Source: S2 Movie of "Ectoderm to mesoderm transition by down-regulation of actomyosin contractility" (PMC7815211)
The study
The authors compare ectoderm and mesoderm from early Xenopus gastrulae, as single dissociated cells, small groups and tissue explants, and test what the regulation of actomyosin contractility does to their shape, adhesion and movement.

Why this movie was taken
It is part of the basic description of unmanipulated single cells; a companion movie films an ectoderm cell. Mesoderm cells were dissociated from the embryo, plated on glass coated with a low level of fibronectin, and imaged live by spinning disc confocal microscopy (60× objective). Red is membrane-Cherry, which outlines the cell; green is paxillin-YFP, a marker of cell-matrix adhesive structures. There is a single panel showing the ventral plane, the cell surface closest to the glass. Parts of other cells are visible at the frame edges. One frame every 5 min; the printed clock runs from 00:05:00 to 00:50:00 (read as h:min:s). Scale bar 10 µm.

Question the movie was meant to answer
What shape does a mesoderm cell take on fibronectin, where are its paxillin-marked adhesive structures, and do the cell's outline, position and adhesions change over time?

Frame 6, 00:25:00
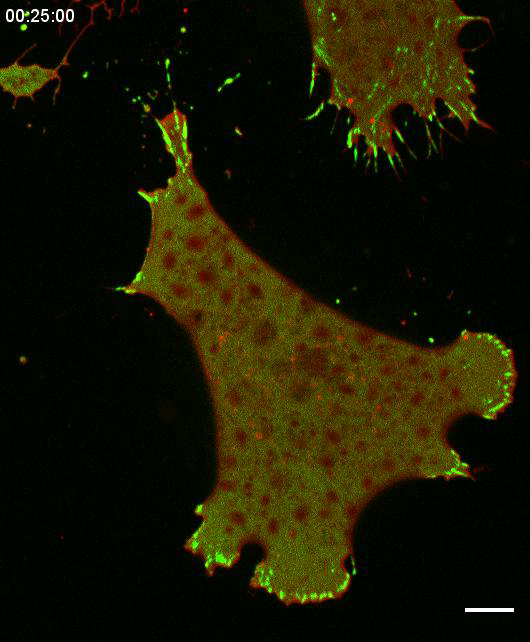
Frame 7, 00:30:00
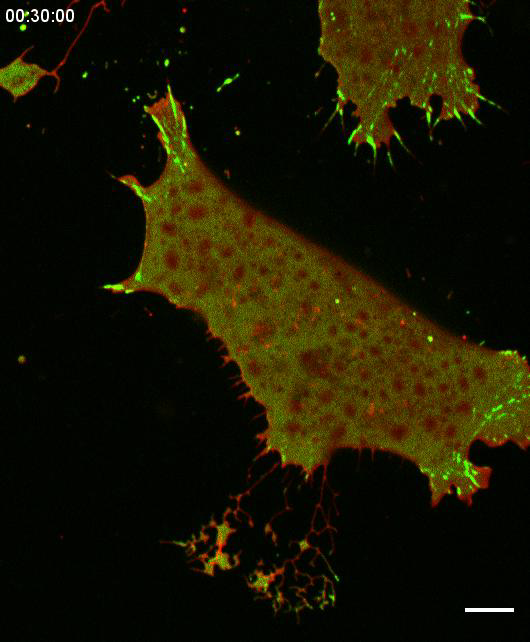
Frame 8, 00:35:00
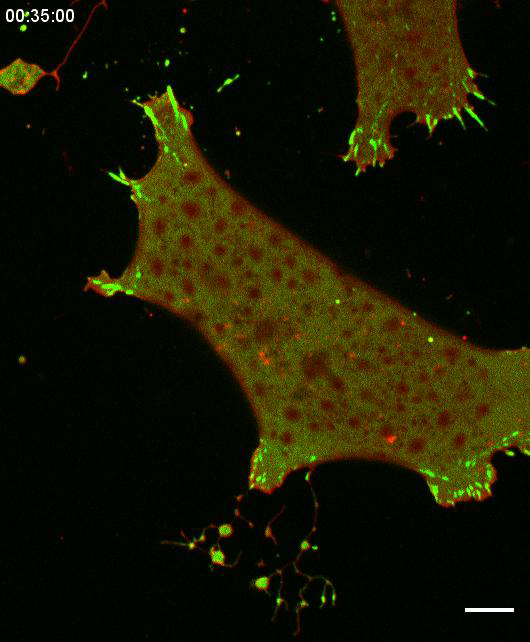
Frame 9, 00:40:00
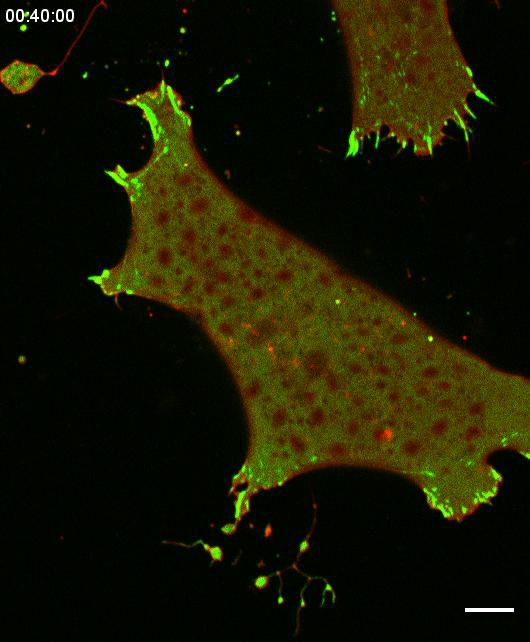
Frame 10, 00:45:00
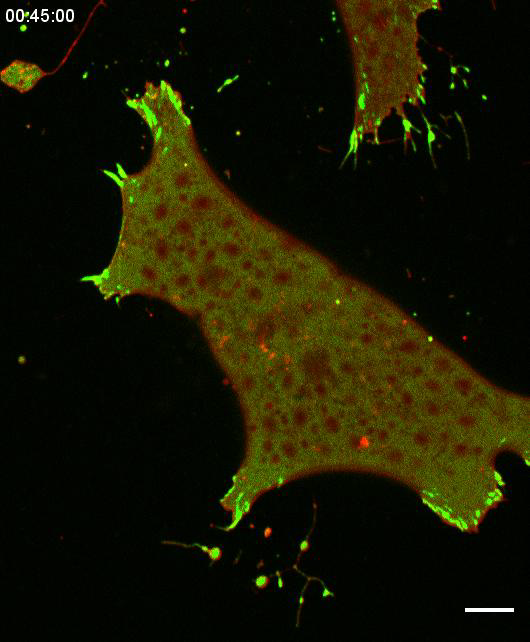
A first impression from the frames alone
A dense retraction meshwork coarsens into beads within 5 min: pearling or migrasome-like bodies. Seen: at 00:30 the front leaves a dense branched mesh with irregular islands. By 00:35 it is a sparse tree with rounded, paxillin-positive swellings at tips and branch points, and some last to 00:50. Known: tense membrane tubes can pearl, and migrasomes form on retraction fibres, including in zebrafish gastrulae. Inference: these could be migrasome-like organelles, or simply passive beading of torn cytoplasm. The beads hold much paxillin, so they carry adhesion proteins and cytoplasm, not only membrane. The background does not mention shed bodies.

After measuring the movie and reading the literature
A collapsed frog-cell lobe leaves fragments that round
When one lobe of a crawling frog mesoderm cell collapsed, it left a lacy patch of membrane and cytoplasm on the glass, and within five minutes this had shrunk into a few rounded blobs joined by threads, most of them rich in an adhesion protein.

The cause is untested. There is no tetraspanin label, z-stack, fast imaging, force perturbation or peel control, and the full sequence is seen once: one collapse of one cell. Three cells in the field leave cut-off material.

What is seen is clear. Between 00:25 and 00:30 the lower lobe collapses and leaves a lace of threads and ragged islands. By 00:35 it is a sparse tree carrying rounded bodies. Shed area falls from 108 to 57 and then about 40 um2, branch points from 31 to 11 and then single figures, and the area fall holds at four of four thresholds. Drift and display are stable.

The two largest bodies come from the two largest islands, which shrink from 22.8 and 16.0 um2 to 9.2 and 7.3 um2, become convex and then do not grow. Eight of eleven bead positions lie on material already widened in frame 7. This favours rounding of torn lamella over swelling of thin fibres. Small tip and junction bodies may be pearls; some gain area as threads retract and tips merge.

Paxillin exceeds cytosol 2.7-3.5 times in four of five bodies in frame 8, and 1.2 times in the fifth. Its source is unsettled. Six of eleven positions lie within 0.5 um of former adhesions but three are over 5 um away, and islands in frame 7 were only slightly brighter than the cell. Nor does green/red rise when a neighbour's islet compacts from 58.5 to 40.7 um2.

None of four other movies shows the sequence. Immobile ectoderm sheds nothing in the frames viewed, a single Rock-inhibited cell nothing, a Rock-inhibited group leaves one fragment in the last frame, and bright field cannot tell.

The paper does not discuss it in the passages found. Fig 1F' ends one frame before the collapse, and Fig 1B and 1D contain unlabelled fragments. The nearest opened paper, a migrasome review, describes similar bodies but with hours of expanding growth; tension-driven swelling and merging at junctions are also published. What remains new is one Xenopus example of island rounding.

Verdict: observation confirmed; pearling plausible for the small beads only; migrasome identity untested and disfavoured for the large ones; passive rounding likely, its force inferred. Modest interest.

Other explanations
1. Migrasome biogenesis, about 10% for the larger bodies, higher but unquantified for the small ones. For: tips and junctions, right size, integrin-linked sites, zebrafish gastrula mesendoderm; 2 small bodies gain area. Against: described as taking hours and expanding, whereas 2 of 2 large bodies form by shrinkage and do not grow. Needed test, tetraspanin and internal vesicles, cannot be run.
2. Tube pearling or tension-driven junction bulging as the main process, about 10%. For: junction bulges are favoured and arm bulges merge into them, as seen here in the small bodies. Against: no periodic beads on threads, and the 2 largest bodies start as islands. Likely contributor to small beads.
3. Active actomyosin contraction inside the fragments, about 5-10%, really indistinguishable in these images from the passive reading. No test possible here.
4. Imaging artefact, about 2%: drift, display and threshold checks argue against.
5. Photodamage triggering the collapse: not excluded as trigger; similar bodies are present in the first frames but their pre-imaging history is unknown.

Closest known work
Nearest, opened by passages: PMC11473597, migrasome review. Same: adherent bodies 0.5-3 um at tips and junctions of retraction fibres, integrin at the sites, zebrafish gastrula mesendoderm. Different: hours-long, expanding biogenesis with tetraspanin and cholesterol; its retractosomes form in minutes but are 50-250 nm. PMC9950420 (opened by passages): tension-driven swellings with little tetraspanin come first, move and coalesce; different: thin fibres of NRK cells, stable bodies grow. PMC11900186 (opened by passages): junction-preferred bulging, arm bulges merging into it; different: about 100-nm tubes, no lamella islands, no paxillin. PMC11081009 and PMC10397319: abstracts only. Targeted searches returned no paper on Xenopus migrasomes or residues of Xenopus gastrula mesoderm; they cover open titles and abstracts only. What is left as new: one filmed example in Xenopus mesoderm where micron-sized, paxillin-containing bodies arise by rounding of torn lamella islands.

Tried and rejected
Drift, duplicate frames, rescaling, threshold choice: not the cause. Growth as a migrasome test: 2 of 2 large bodies do not grow; D and two small bodies do gain area, with stretching or merging. Beads as old focal adhesions: 6 of 11 within 0.5 um, 3 of 11 over 5 um. Beads as plain cytosol: 4 of 5 exceed it in frame 8, 1 of 5 barely. Green/red rise as a general mark of rounding: fails in the neighbour's islet. First region included returning cell parts, replaced; site A after frame 8 is contaminated and not used. The islet's frame-5 area (131.7 um2) may include attached cell and is not used. Automatic counts at the right neighbour include attached fibres.

